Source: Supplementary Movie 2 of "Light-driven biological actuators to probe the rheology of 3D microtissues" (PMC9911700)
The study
The authors build sub-millimetre 3D tissues from NIH 3T3 mouse fibroblasts in collagen I, held between flexible T-shaped PDMS cantilevers. The cells stably carry a CRY2/CIBN optogenetic probe (opto-RhoA): blue light brings the activator ARHGEF11 to the membrane, near RhoA, a major regulator of contractility. They use local light stimulation to study tissue mechanics.

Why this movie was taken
It tests the response to a small, round stimulus. One opto-RhoA microtissue between two cantilevers (left and right) is stimulated at its centre with a 50 µm diameter disc of blue light at 1 min 20 s (marked by a blue disc). Top: brightfield, top view. Middle and bottom: maps of strain along x (εxx, the cantilever-to-cantilever axis) and along y (εyy), computed by particle image velocimetry relative to the start. Colour scale +2% (dark red) to −6% (blue), zero is orange; negative is compression, positive is stretch. Clock in min:s, 00:00 to 12:00. Scale bar 50 µm.

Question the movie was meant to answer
How does the tissue deform over time after a disc-shaped light stimulus, where, and how do the strains along x and y compare?

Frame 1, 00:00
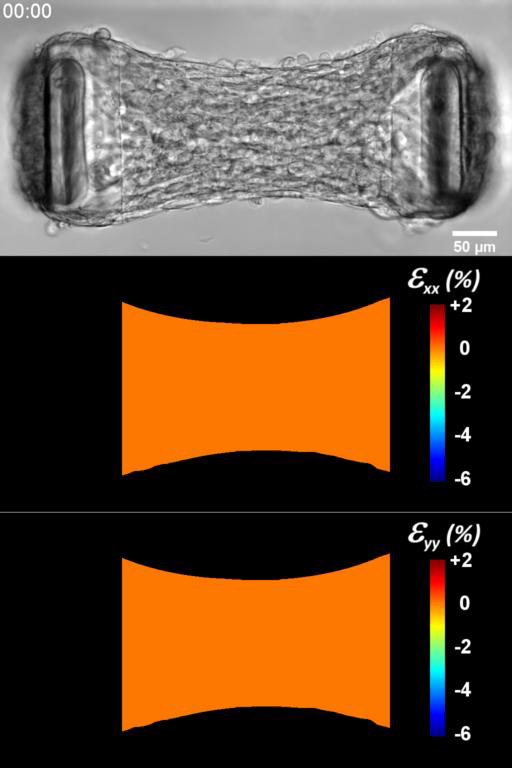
The fibroblasts have built a living cable: NIH 3T3 cells embedded in collagen I pull on the matrix and on each other until the tissue hangs taut between two flexible cantilevers. Its free edges curve inward, narrowest at mid-span, as expected when contractile tension along the tissue and at its borders is balanced by the anchors. Cells and matrix form streaks running mostly from cantilever to cantilever, most clearly along the edges, so the tissue is probably stiffer, and pulls harder, along x than along y. A few rounded cells sit loosely on the border.

In fibroblasts, RhoA sustains this tension through ROCK, which promotes myosin II activity, and through formins, which build actin filaments. Blue light will make CRY2 bind membrane-anchored CIBN, carrying ARHGEF11 to RhoA and raising contractility only in the lit cells. The unlit tissue then serves as a mechanical load, and how it stretches or follows will reveal its stiffness, viscosity and directionality.

For now the tissue is at baseline, before any light. Both strain maps are uniformly zero because this frame is their reference; that does not mean the tissue is free of stress, since its curved edges suggest it already carries resting tension.

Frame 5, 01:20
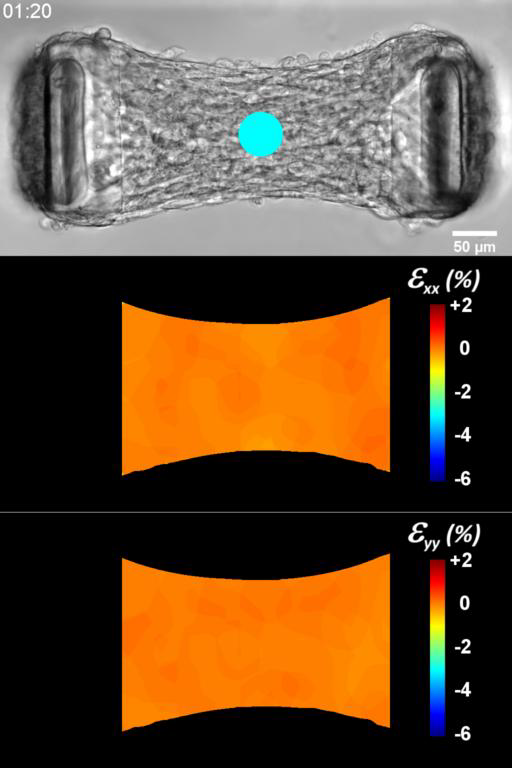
The tissue holds a nearly steady mechanical balance until the light arrives: over 80 s its fibre streaks and cantilevers stay put, so the fibroblasts' resting pull is matched by the anchors. Both strain components show only faint patches of a few tenths of a percent or less around zero. Most are shifting and probably combine small cell movements with tracking noise, setting the floor any real response must exceed. The one steady trend is at the free edges, which compress by about 0.2% along x at mid-span, so border cells may already be tightening slightly on their own.

Blue light now reaches the central cells, in a disc spanning roughly a third of the tissue's narrowest width, so unlit tissue surrounds the activated zone on all sides. In epithelial cells, ARHGEF11 recruited by CRY2–CIBN reaches the membrane in under 10 s (PMC5309899), but RhoA activation, ROCK signalling and myosin force take longer, typically tens of seconds. The lack of compression in the disc fits a signal only just switched on. Because the stimulus is round, unequal strains along x and y would point to directionality in the tissue or its boundaries.

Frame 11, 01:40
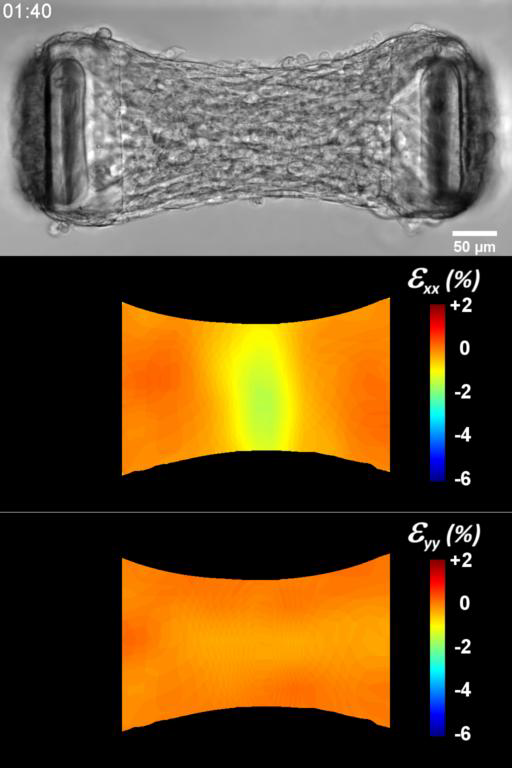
The lit fibroblasts are now contracting, within 20 s of the light, and they shorten the tissue mainly along its length. Compression along x reaches about 1.6% at mid-span, well above the baseline flicker, while εyy shows only a diffuse band of 0.3–0.4% along the midline. This timing fits ARHGEF11 recruitment followed by RhoA–ROCK activation of myosin II, though neither is imaged here. The activated actomyosin probably pulls along the cells and fibres already aligned with x, turning a round signal into directional shortening.

The x-compression is strongest near the disc but reaches both free edges at 1.0–1.2%, so unlit tissue beside the stimulus shortens too. Mechanical coupling through cells and collagen probably drags it along; scattered light, or smoothing in the strain calculation, could also widen the band. The anchors yield: the two cantilevers have bent toward each other by about 1.2 µm in total, so the whole tissue is shortening and its end-to-end tension has risen. The flanks hardly change length so far; a hint of stretch on the left is still close to the noise.

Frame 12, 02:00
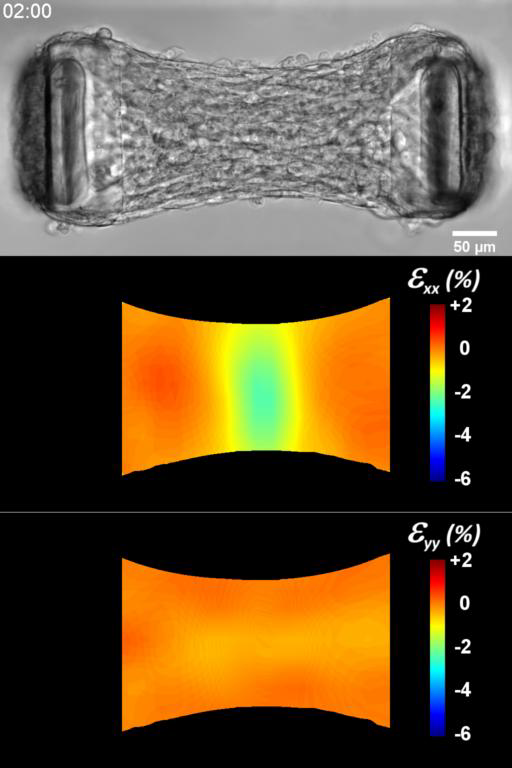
The activated fibroblasts are still shortening the tissue, but more slowly. Peak compression along x deepens from about 1.6% to 2.4% at mid-span, a smaller gain than in the first 20 s of light. The cantilevers bend further inward, to about 1.7 µm in total. Because their bending follows the tissue's tension, the pull is still rising, though also by less than before; viscous resistance of cells and collagen may slow the local shortening as well. The compressed band has strengthened toward both free edges while staying centred on the stimulated region, which supports mechanical coupling to unlit neighbours.

Along y, compression remains near half a percent, spread along the midline rather than confined to the disc. A passive material squeezed along x would tend to widen along y, so a weak active pull along y may be cancelling that widening; the tissue could also thicken or lose fluid, neither of which is visible here. Slight x-stretch has grown to about 0.3% in the left flank but stays near zero on the right, so most of the shortening is so far passed on to the cantilevers rather than absorbed by the flanks.

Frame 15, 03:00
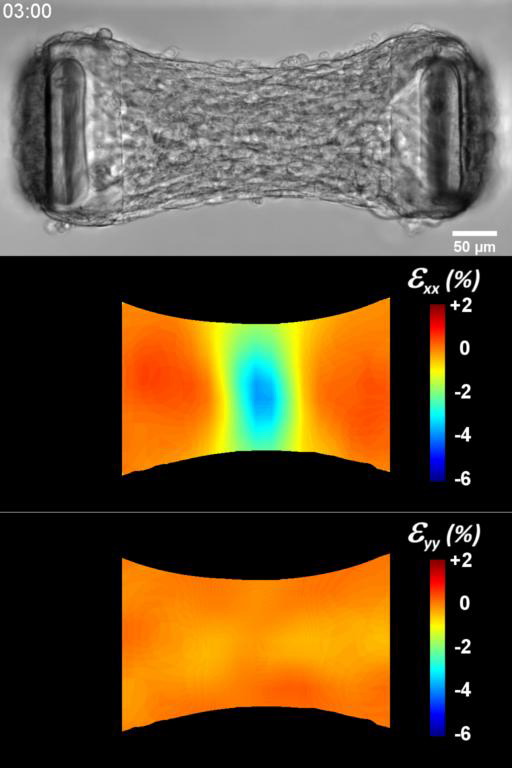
The activated fibroblasts keep shortening their own region 100 s after the light came on, although the pull on the anchors has stopped rising. Peak compression along x deepens from about 2.4% to 3.8%, in steadily smaller steps, while the cantilevers, about 1.8 µm closer than at the start, have barely moved since 02:20. Tension therefore seems to have levelled off before the local shortening, as expected if the tissue is viscoelastic and goes on creeping under a steady pull. CRY2–CIBN pairs, which take about 5 min to separate in epithelial cells (PMC5309899), probably keep RhoA and myosin active meanwhile.

Both unlit flanks now lengthen, by 0.3–0.4% at most, so the contracting centre is drawing material inward from both sides. That stretch recovers only a small part of the shortening; the bending cantilevers allow most of it. Compression also weakens from the disc to 1.9–2.4% at the free edges, so lateral coupling is incomplete.

Along y, the midline compression has faded slightly at the centre while x-shortening grew. Passive sideways widening may be offsetting an active y pull, but the change is small. The response remains strongly directional.

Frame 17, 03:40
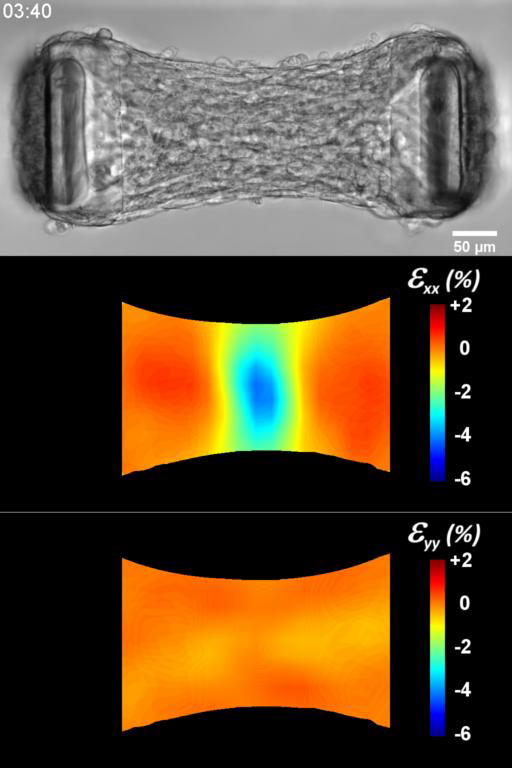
The lit centre is approaching its shortest length. Peak x-compression deepens only slightly, from about 3.8% to just over 4% in 40 s, a much slower gain than in the previous minute. The cantilevers remain about 1.75 µm closer than at the start, no closer than a minute ago, so the end-to-end pull is no longer growing and the small further gain is probably creep under an almost steady load. Both flanks stretch a little more, to about 0.5% at most, so they yield slowly as the centre draws in. The compressed band deepens without widening, giving no sign that contraction is spreading from cell to cell.

Along y, faint compression of about half a percent persists in the flanks but has faded at the centre, where the light fell. That weakens the earlier idea of an active y pull as the source of the whole midline band: the flanks may simply narrow as they lengthen, while sideways widening and active pull may nearly cancel at the centre. These y strains remain small.

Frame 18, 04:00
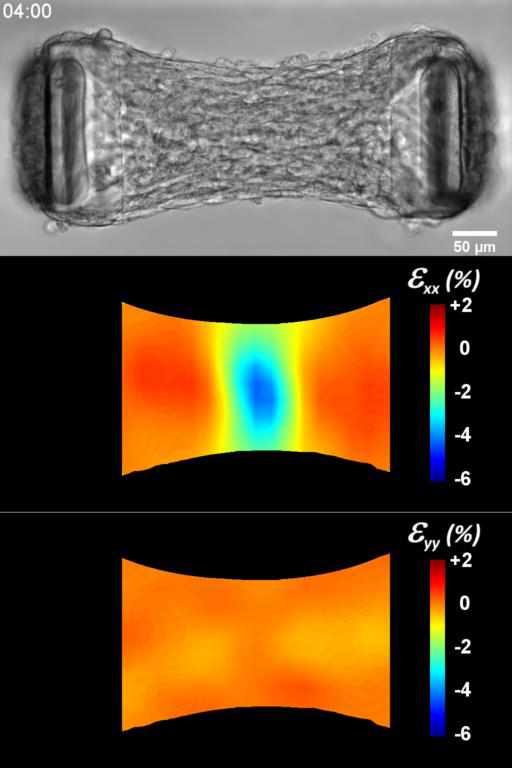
The lit centre is holding its shortened length 160 s after the light. Peak x-compression stays just above 4%, any gain over these 20 s is close to the noise, and the compressed band keeps its width. Both flanks remain stretched by about 0.5% at most.

A steady local strain could mean that the tissue resists like an elastic solid under a constant pull. The anchors hint otherwise: the cantilevers are now about 1.6 µm closer than at the start, slightly less than their closest approach of about 1.9 µm, so tension may have begun to fall while slow creep keeps the centre short. In isolated NIH 3T3 cells carrying a CRY2–CIBN ArhGEF11 probe, force likewise rises for around 2 min after a brief light pulse and then declines over 6–8 min (PMC9989885). The drop here is still small.

Along y, faint compression of about half a percent still lies in the flanks and keeps fading at the centre. That modestly supports flank narrowing under stretch, though the strain is small.

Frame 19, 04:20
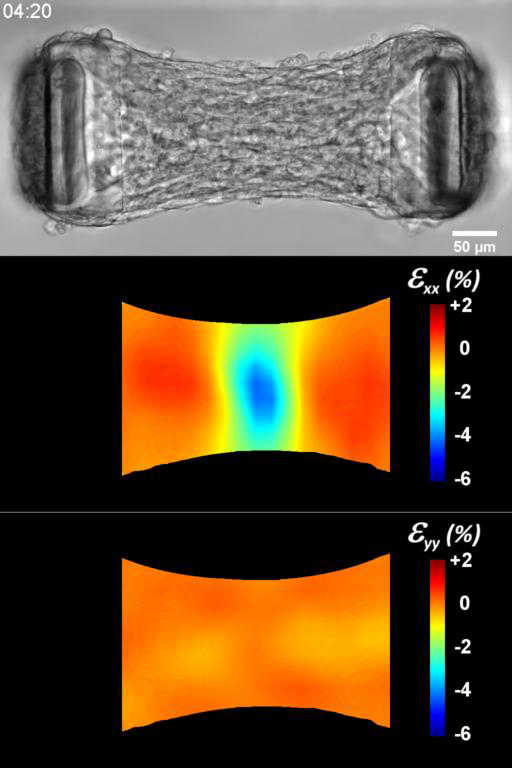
The lit centre is still holding its contraction 3 min after the light came on. Peak x-compression remains just above 4%, the band has the same width, and the flanks stay stretched by 0.5–0.6% at most, with only small changes. This fits CRY2–CIBN pairs that last for minutes and probably keep RhoA and myosin at least partly active. The cantilevers, now about 1.6 µm closer than at the start, are no longer at their closest, so a constant local strain need not mean a constant pull.

The lengths roughly add up: the centre has shortened by about 2.7 µm along the midline, and the two weakly strained flanks recover only about 0.7 µm, leaving this stretch of tissue about 2 µm shorter. The cantilevers' inward bending supplies most of that, and tissue around the anchors probably the rest. The anchors, more than the unlit tissue, therefore give way to the activated cells.

Along y, faint compression again lies in the flanks and is nearly absent at the centre, so the response remains strongly directional.

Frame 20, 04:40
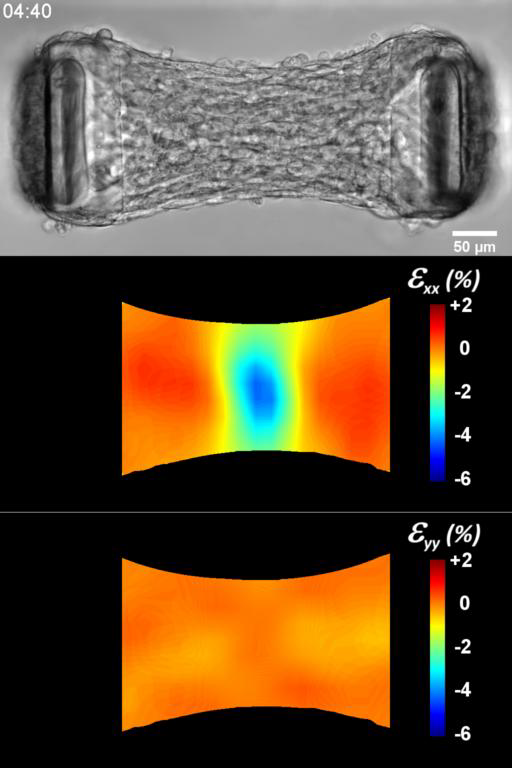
The lit centre is still short 200 s after the light came on, but the pull on the anchors is already easing. Peak x-compression stays just above 4%, the band keeps its width, and the flanks stay stretched by 0.5–0.6% at most. Meanwhile the cantilevers have sprung back to about 1.4 µm of inward bending, roughly a quarter below their maximum. Tension in the tissue is therefore falling while the centre keeps its length, which makes constant RhoA–myosin pull against a purely elastic load unlikely. More likely, force from the activated cells is declining slowly while viscous creep, seen as flanks that have not recoiled, masks it locally.

Compression at the lower free edge has eased slightly since 03:40, too little to count as release of the whole band. Along y, the faint flank compression persists while strain at the centre is now essentially zero, so its broad arrangement has lasted even if its fine detail is uncertain.

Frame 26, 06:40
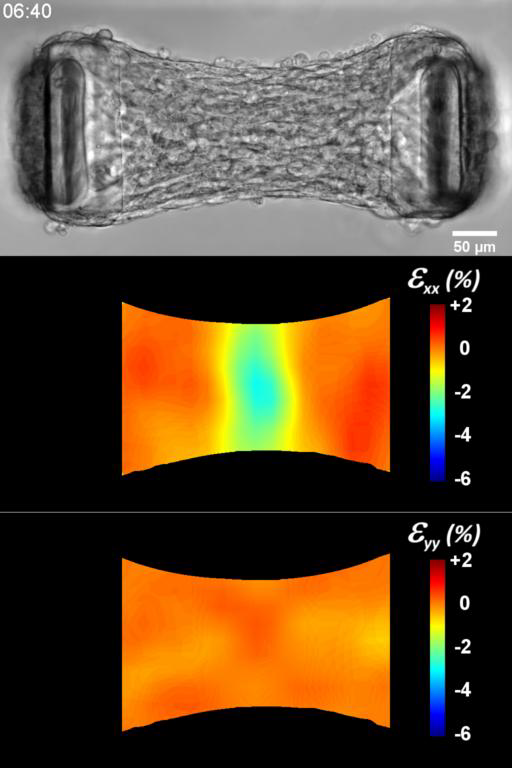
The central fibroblasts are now letting go: local strain held until about 05:00, then peak x-compression eased steadily from just above 4% to roughly 2.9% by 06:40. About a third of the shortening has been recovered in 100 s, far slower than the onset, which gained 1.6% in 20 s. The cantilevers, which began to spring back earlier, now bend inward by only about 0.9 µm, half of their maximum, so tension leads and strain follows. This slow decline probably follows CRY2–CIBN dissociation, which takes about 5 min in epithelial cells (PMC5309899), with RhoA and myosin then being switched off; viscous recoil adds delay.

The stretched left flank has clearly relaxed, while the right keeps some stretch near its anchor. The core loses compression faster than the free edges, which still hold about 1.8%, so the band becomes more even across the tissue; the borders may recover more slowly.

Along y, strain stays small, with slight stretch at and beside the centre, as expected if passive widening outlasts a fading active y pull.

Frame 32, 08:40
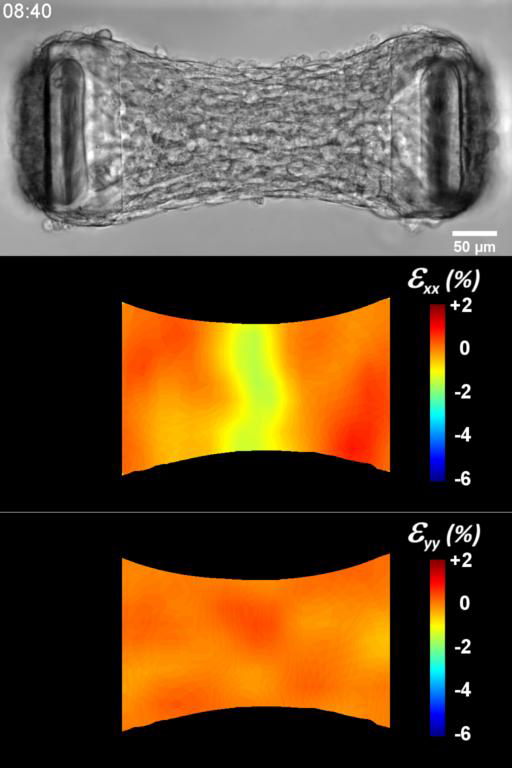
The central fibroblasts continue to relax, with peak x-compression falling from about 2.9% to roughly 1.6%, so around 60% of the shortening is now recovered. The cantilevers have recovered further, to about 0.4 µm of inward bending, or nearly 80%. Tension thus returns ahead of local strain, as expected if RhoA and myosin activity are fading and viscous recoil holds the tissue back.

The core relaxes more than the free edges, which still hold about 1.3%, leaving a nearly even, slightly wavy band across the tissue. The disc-centred peak has therefore almost disappeared. The border cells and fibres may recoil slowly, or have rearranged during the contraction.

The flanks do not recoil symmetrically: the right keeps its stretch, even slightly more near one corner, while the lower part of the left now shows faint compression. With the anchors nearly back, simple recoil does not explain this; resting cells' own activity probably contributes, or the tracking drifts.

Along y, a stretch of about 0.3% persists beside the centre although x-compression has nearly halved, so passive widening explains it less well.

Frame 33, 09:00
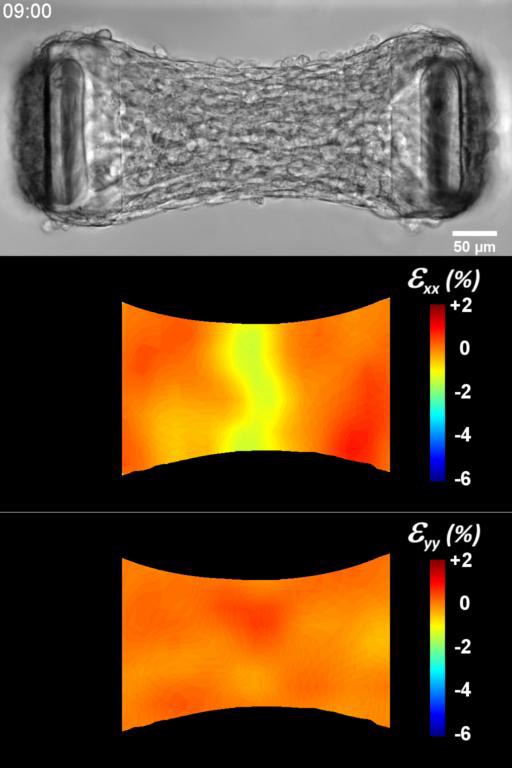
The lit core keeps releasing slowly. The compressed band at mid-span eases there by nearly 0.2%, to about 1.3%, a step of the same size as those before it rather than flicker. This fits a decay in which most of the extra RhoA–myosin activity has gone and the remaining shortening is released by slow viscous recoil. The free edges stay near 1.3%, so the band runs evenly from edge to edge, with no peak left at the disc.

The flanks keep their asymmetry, stretched near the right anchor and faintly compressed in part of the left. That persistence makes frame-to-frame flicker unlikely, and slow activity of resting cells remains a plausible cause.

Along y, the faint stretch between the centre and the upper edge is marginally stronger although x-compression has not grown, which further weakens passive widening as its explanation. It remains only a few tenths of a percent.

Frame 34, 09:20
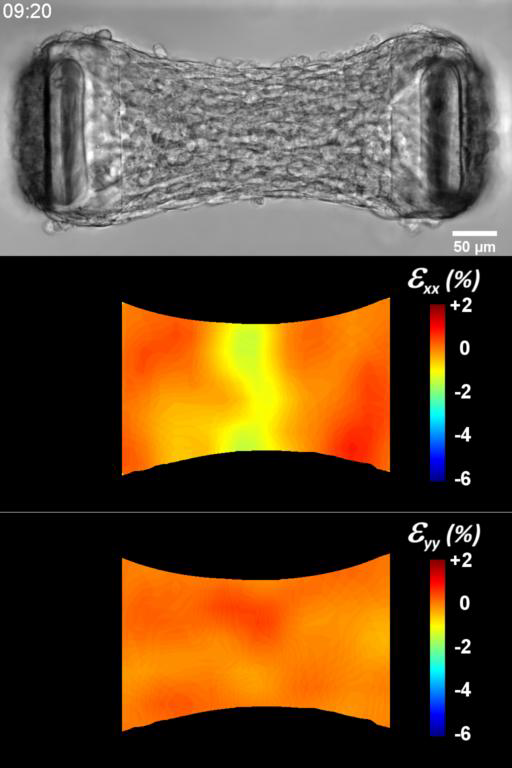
The central fibroblasts are still letting go, so the lit core is now slightly less compressed than the unlit borders. Over these 20 s, x-compression at the core eases from about 1.3% to 1.2%, while both free edges stay near 1.3%. The step is small, but it extends the steady trend seen since 06:40, in which the core recovers faster than the edges.

Continued release at the core argues against its remaining shortening being fully locked in, and fits the last of the extra RhoA–myosin activity fading, or slow viscous recoil. Compression lingering at the borders is harder to attribute to the light. Stiff, aligned edge fibres may recoil slowly or have rearranged, or resting border cells may have tightened on their own, as a slight edge compression before the light suggests they can.

The flanks stay asymmetric: the faint compression on the left now merges with the central band, and stretch persists near the right anchor. Along y, the slight off-centre stretch has not grown, staying within a few tenths of a percent.

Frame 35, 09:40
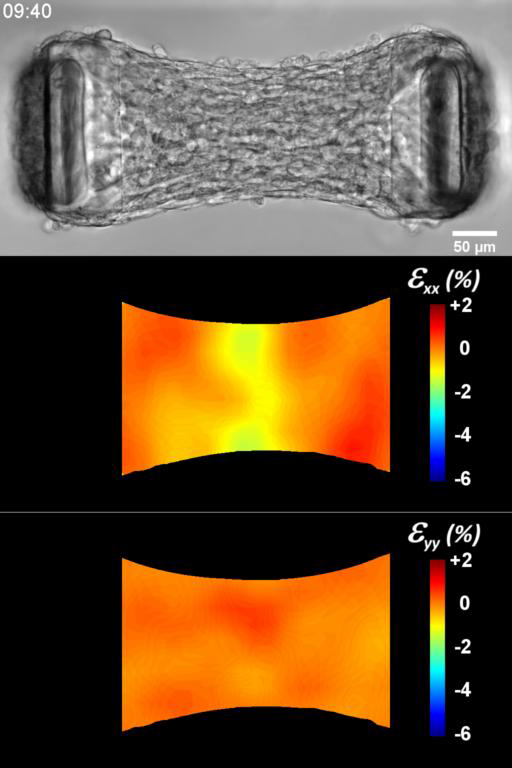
The lit core goes on releasing at a slow, even pace, while the borders change much less. x-compression at the core falls from about 1.2% to 1.0% in these 20 s, so roughly three-quarters of its peak shortening has been recovered and most of the light-driven pull has probably gone. The free edges hold 1.2–1.35%. Continued recovery at the core fits fading RhoA–myosin activity or viscous recoil better than lasting rearrangement there; at the edges, rearranged cells and fibres remain possible.

The left flank itself is uneven: the part near the upper edge is slightly stretched, while the part below the midline keeps its faint compression. The right flank remains stretched near its anchor. This patchiness refines the earlier left–right contrast and fits local activity of unlit cells better than uniform elastic recoil, though drift in the tracking could contribute. Along y, the slight off-centre stretch persists without clear growth.

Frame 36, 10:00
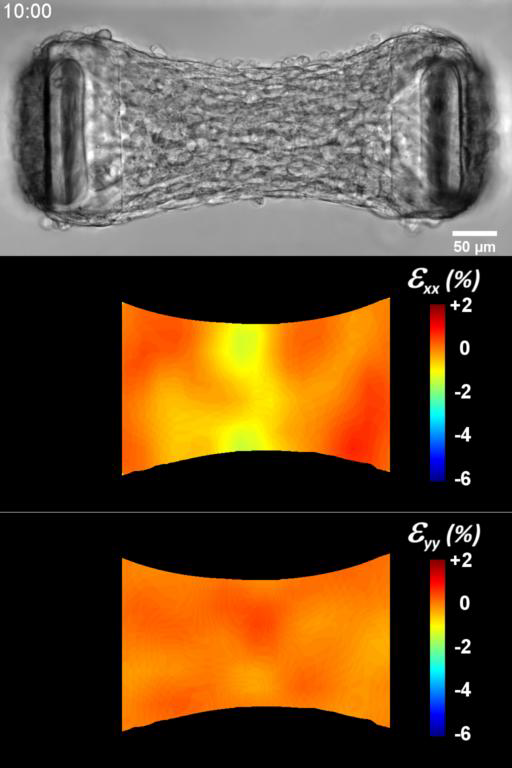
The lit core keeps recovering 8 min 40 s after the light. x-compression there has eased to about 0.9%, against 1.1–1.25% at both free edges, which are falling much more slowly. The fibroblasts have probably lost most of their extra RhoA–myosin pull, and what remains at the borders looks more like slow recoil or rearranged edge fibres than active contraction, though resting border cells could also be pulling.

The lower part of the left flank stays faintly compressed, slowly deepening, and the right flank stays stretched near its lower corner, so those two features are reproducible. The slight stretch near the upper left is fading, as expected for a flank giving up the last of its stretch. Along y, the off-centre stretch eases slightly but is still there, so it is a lasting feature of a few tenths of a percent rather than flicker, with no clear cause.

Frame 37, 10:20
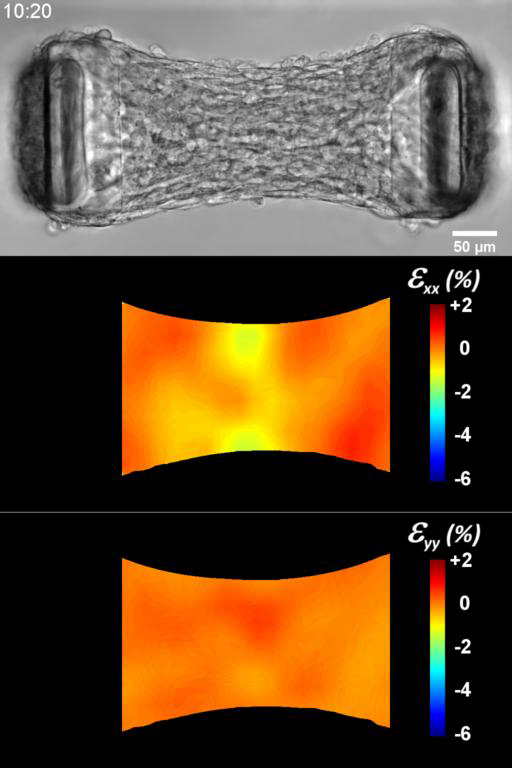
The lit core is pulling ahead of its borders in recovering. A small patch just left of the disc's centre has eased to within about 0.3% of its starting length along x, while the rest of the core stays below 1% and the free edges hold about 1.2–1.3%. The fibroblasts that received the light have therefore probably lost nearly all their extra RhoA–myosin pull. The edges do not ease in these 20 s, but they have crept down by about 0.1% since 09:00, so very slow viscous recoil, rearranged edge fibres and resting border-cell tension all remain possible.

The right flank stays stretched near its lower corner, and the faint compression of the lower left flank persists. The slight upper-left x-stretch has faded further, to about 0.1%, while the off-centre y-stretch is unchanged within the noise.

